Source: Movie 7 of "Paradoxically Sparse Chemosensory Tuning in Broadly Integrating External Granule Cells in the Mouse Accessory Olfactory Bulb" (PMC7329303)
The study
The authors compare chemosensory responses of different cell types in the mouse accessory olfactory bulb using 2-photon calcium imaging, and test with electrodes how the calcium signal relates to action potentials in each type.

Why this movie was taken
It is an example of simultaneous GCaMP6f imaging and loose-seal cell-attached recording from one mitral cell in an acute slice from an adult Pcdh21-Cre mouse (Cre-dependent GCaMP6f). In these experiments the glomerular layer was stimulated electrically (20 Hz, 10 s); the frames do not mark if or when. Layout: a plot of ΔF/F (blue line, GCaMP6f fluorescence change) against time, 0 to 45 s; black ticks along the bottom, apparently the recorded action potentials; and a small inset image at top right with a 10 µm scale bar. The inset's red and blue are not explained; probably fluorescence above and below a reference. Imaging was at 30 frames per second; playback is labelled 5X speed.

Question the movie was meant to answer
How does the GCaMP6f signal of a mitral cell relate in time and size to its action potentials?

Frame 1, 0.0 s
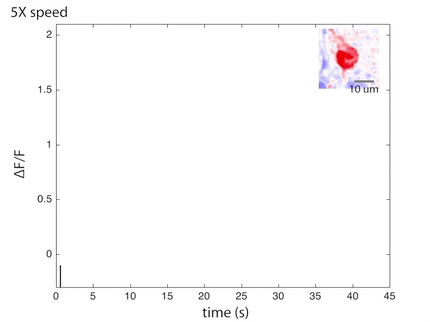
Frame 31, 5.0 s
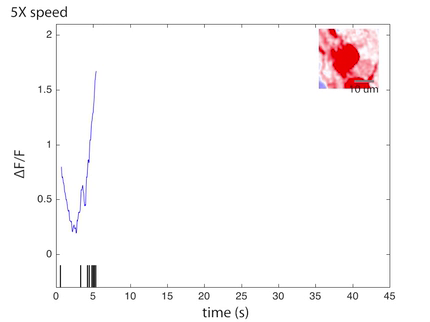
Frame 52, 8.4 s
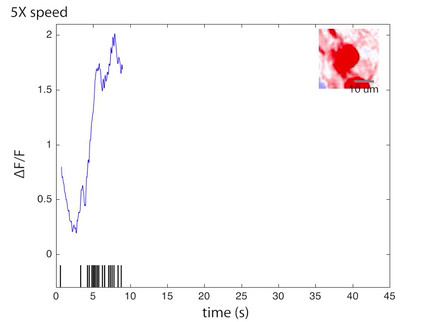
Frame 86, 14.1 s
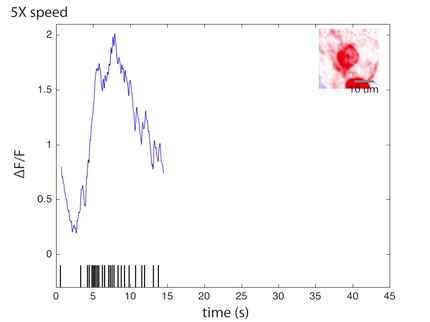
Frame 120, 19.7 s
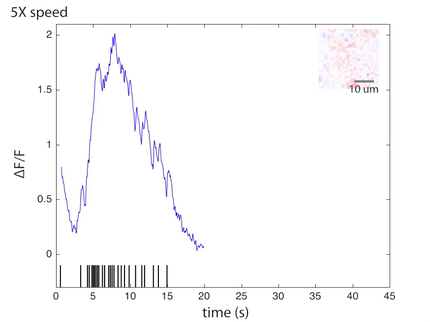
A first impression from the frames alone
Somatic calcium signal rises before the first spike of the main bout, and dense firing follows only about 2 s later. ΔF/F climbs from about 0.2 to 0.4 at roughly 2.8-3.2 s with no tick, and dense firing starts only near 4.8 s. Spike-driven entry alone does not predict a rise before the spike. A slow glutamate-driven depolarization (metabotropic, NMDA or low-threshold calcium channels) could load calcium and recruit the cell gradually. Contaminating neuropil light, trace smoothing or a missed spike could also give this, and the stimulus time is unmarked.

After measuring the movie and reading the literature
Whole tissue brightens before the recorded cell fires
In one event in one mitral cell, calcium light climbed for about half a second before the first marked spike, but the surrounding tissue and a neighbouring cell brightened at almost the same moment, so the early rise cannot be credited to that cell alone.

A mitral cell was imaged while a loose-seal electrode marked its spikes. The tests that would settle the cause (raw images, raw electrode trace, stimulus marker, voltage, channel block) are not available, and everything below rests on one event in one cell.

The observation is real. The trace leaves about 0.24 near 2.6 s and reaches 0.40 before the tick at 3.18 s; dense firing starts at about 4.66 s. The soma gains 52 display units in three frames. The 11 other ticks show -38 to +16, and the largest non-overlapping spike-free rise is 16. Smoothing and lateral drift do not explain it; focus could not be tested.

The interpretation is not established. In the same frames the tissue brightens: 46 of 50 tiles away from the soma rise by more than 5 units, as do a process touching the soma and a second cell. A later bout is a control inside the movie. There the soma gains 156 units, the far field 8, the process 2. So the early field signal is mostly not blur from this soma, although 30 of 50 tiles rise slightly in that bout too.

Subtracting the local ring removes most of the rise at the bottom and left of the soma but leaves 31-35 units on the right and 47-49 on top. This counts against contamination as the whole answer. It also counts against a uniform response of the soma, since the pattern is lopsided and correlates weakly with most single-spike maps. On average the remainder is about one spike in size. Real calcium entry, a missed spike, or a process crossing the upper soma could each give it. The soma was also about 14 units up one frame before the ring moved, close to noise.

The trigger is unknown. A process that stays bright for about 10 s suggests the stimulus train, but firing builds up far more slowly than in the paper's evoked example. The paper appears to plot this recording from about 21 s onward as MC 1 in Fig. 6F, labelled spontaneous, leaving out the first 20 s. Its analysis begins at the first evoked spike and does not mention neuropil.

Tissue brightening ahead of somatic events is already described in striatum, and GCaMP6f recordings are known to need neuropil subtraction. The one testable companion, Movie 6, shows no pre-spike rise at 3 of 3 isolated ticks.

Verdict: a true but single observation, with field-wide light as the likeliest large contributor and a modest own-cell component neither shown nor excluded.

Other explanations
(1) Own-cell pre-spike calcium (NMDA, mGluR1, low-threshold channels, or a dendritic event). For: gradual build-up, right and top remainder, f15 lead. Against: one event, left and bottom remainder nearly nil, map inside the soma matches single-spike maps poorly (r 0.13-0.14 for three, 0.44-0.49 for two), no voltage or pharmacology. About 35%. 
(2) Spike missed by the electrode or plot. For: mean remainder over sectors is about 22-27 units, and single spikes give 12-37. Against: three-frame climb, where single spikes mostly step in 1-2 frames; top sector larger than any of 5 single spikes. About 15%. 
(3) Smoothing or misalignment. Against: 0 of 11 other ticks. About 4%. 
(4) Movement or focus. Lateral shift at most 0.2 px; focus untested. About 4%. 
(5) Saturation and duplicate frames: soma unsaturated here; duplicates copy values. Not a cause. 
The trigger is separate: a 10 s glomerular train is suggested by the adjoining process staying high from about 3.0 s to 12-13 s, but dense firing about 1.9 s late differs from Fig. 6G, where it starts with the bar; a spontaneous network event is not excluded.

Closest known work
Nearest: PMC6338468 (opened, passages). In striatal cholinergic neurons the GCaMP6s neuropil signal precedes somatic events, starting about 2 s earlier across 44 soma-annulus pairs. Same: labelled tissue brightens before soma events. Different: striatum, microendoscope, lead defined against somatic calcium rather than a recorded spike. Left as new: only a single example in an AOB slice with spike ticks. 
PMC8060029 (opened, passages): cell-attached plus GCaMP6 in cortex; soma light is contaminated by neuropil, best factor 0.82 for GCaMP6f, possibly more important in network-wide activity. Same caveat, other cells. 
PMC4684409 (opened, passages): AOB mitral persistent firing after brief nerve stimulation; no pre-spike calcium in passages found. 
PMC4294165 (opened, passages): AOB and MOB mitral afterdepolarisations with dye imaging; no pre-spike calcium in passages found. 
PMC10733964 (opened, passages): AOB nerve-terminal GCaMP3 and mitral EPSCs; no mitral soma calcium. 
Searches returned no paper whose title or opening reports pre-spike somatic calcium in AOB mitral cells; this covers openly licensed papers only.

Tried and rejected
First digitisations failed (the last frames are blank), frame 273 used. Matching to Fig. 6G for stimulus time: different trial. Backward smoothing: not supported. Lateral motion: not supported. An earlier statement that Movie 6 shows a small pre-tick rise is withdrawn: that 18-unit change lies within its noise. An earlier statement that no Movie 7 trace is plotted is withdrawn. Reading the ring-subtracted remainder as evenly soma-shaped is withdrawn: it sits in two sectors.

